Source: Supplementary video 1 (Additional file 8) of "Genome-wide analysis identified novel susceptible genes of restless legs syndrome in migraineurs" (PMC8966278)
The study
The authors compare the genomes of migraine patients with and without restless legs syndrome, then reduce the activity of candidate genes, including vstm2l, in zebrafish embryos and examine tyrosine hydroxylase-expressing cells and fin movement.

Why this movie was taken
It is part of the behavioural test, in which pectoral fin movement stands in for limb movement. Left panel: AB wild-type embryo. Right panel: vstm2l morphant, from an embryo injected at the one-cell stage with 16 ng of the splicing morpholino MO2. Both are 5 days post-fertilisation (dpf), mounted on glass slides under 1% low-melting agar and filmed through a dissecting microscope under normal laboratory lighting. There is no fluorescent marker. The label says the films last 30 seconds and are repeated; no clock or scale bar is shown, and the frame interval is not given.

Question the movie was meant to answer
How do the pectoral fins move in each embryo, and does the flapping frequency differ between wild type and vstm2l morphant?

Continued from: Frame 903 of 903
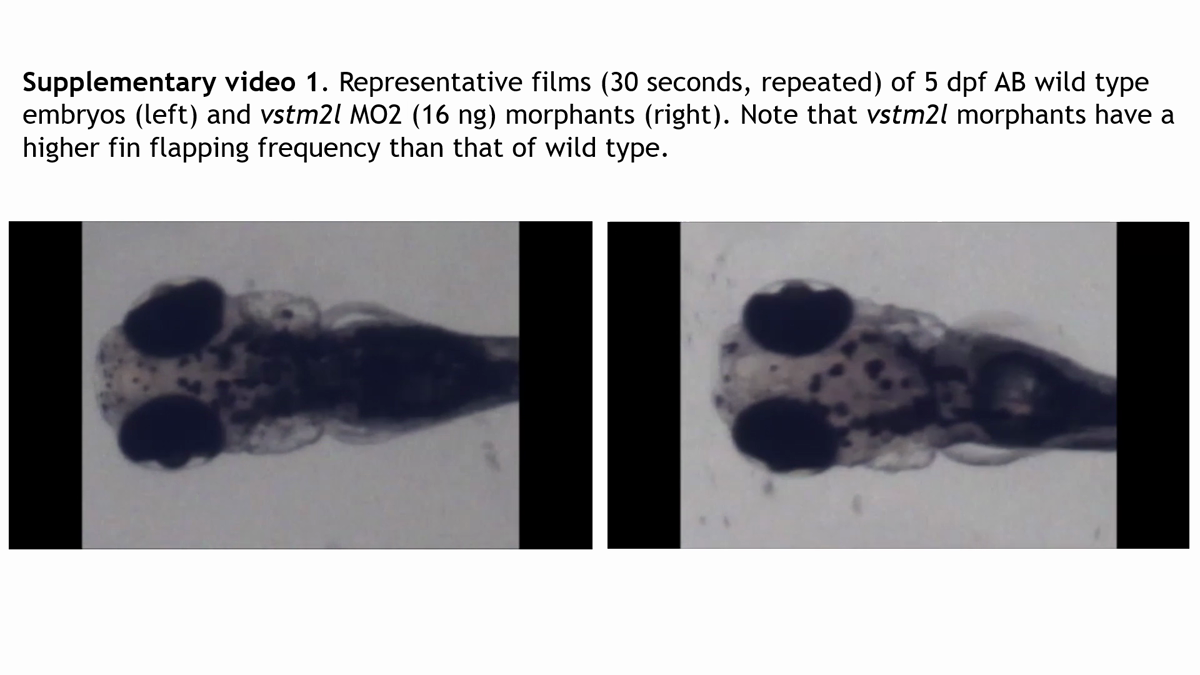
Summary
Each larva's pectoral fins are moved by abductor and adductor muscles under motor neurons, which probably receive rhythmic commands from the hindbrain. Times are given as frame numbers; frame 903 matches frame 1, so the film loops here. If one pass lasts 30 seconds, the rate is about 30 frames per second.

The morphant rested until frame 119, then fired 27 short episodes, from 121 to 867, before quiet through 901. Each kept both fins out for about 4 to 18 frames (median 8) and was followed by a return to the flanks. The longest were at 625–641, 739–753 and 853–867. Its fins opened together while the visible trunk stayed almost straight, with only small jolts such as that at 203. Outward swings took as little as two frames (491–493), powered by abductors. The return was quick at first, then slow (209–215), probably finishing by elastic recoil.

The wild type also moved its fins, in about 19 brief movements, most of them small and stronger on one side. The widest were at 363, 541 and 751. Its fins usually closed again within two to six frames.

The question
The movie answers the question partly. For this pair, the morphant flaps more: 27 episodes against about 19 wild-type movements, of which about 15 are clear. The difference in time is larger, with fins out in roughly 28% of frames against about 5%, and the morphant's fins swing much wider. Frames 493–515, 541–547 and 739–755 show the contrast best. The excess comes mainly from longer and wider episodes, and partly from more of them. It is not constant: before frame 120 only the wild type moved. Larval fins are known to beat near 30 Hz (PMC4097112), close to this frame rate, so beat rate within episodes cannot be measured. The flap count therefore depends on whether episodes or beats are scored. One animal per group, without a control-morpholino or rescue comparison here, cannot attribute the difference to vstm2l or dopamine.

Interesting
The morphant's fins open together with almost no trunk bending (315, 493, 703). Other work describes a shared first abduction followed by left-right alternation, and finds more fin-only bouts in low oxygen (PMC4097112). This may be a respiratory-type rhythm. I am confident of the shared opening, but alternation within episodes could be hidden and the function is unsure. Vary oxygen while filming fins and tail at high speed, and record the motor pools.

Eye turns usually come with fin movement: five of seven in the wild type (85, 309, 425, 563, 877; not 171 or 709) and all three in the morphant (121, 443, 701). Shifting the timings at random gives overlap this good in only about 1–2% of trials. Gaze shifts and attempted turns are coordinated in agar-held larvae (PMC5608914), so a hindbrain link that also reaches the fins is plausible. Most fin movements occur with still eyes, so confidence is moderate. Track eyes, fins and tail in many larvae.

A pale, rounded structure, possibly the swim bladder, shows in the morphant's trunk but not the wild type's. It could reflect different inflation, but roll, pigment or exposure could explain it; confidence is low. Compare side views of siblings and control morphants, then relate inflation to flapping.

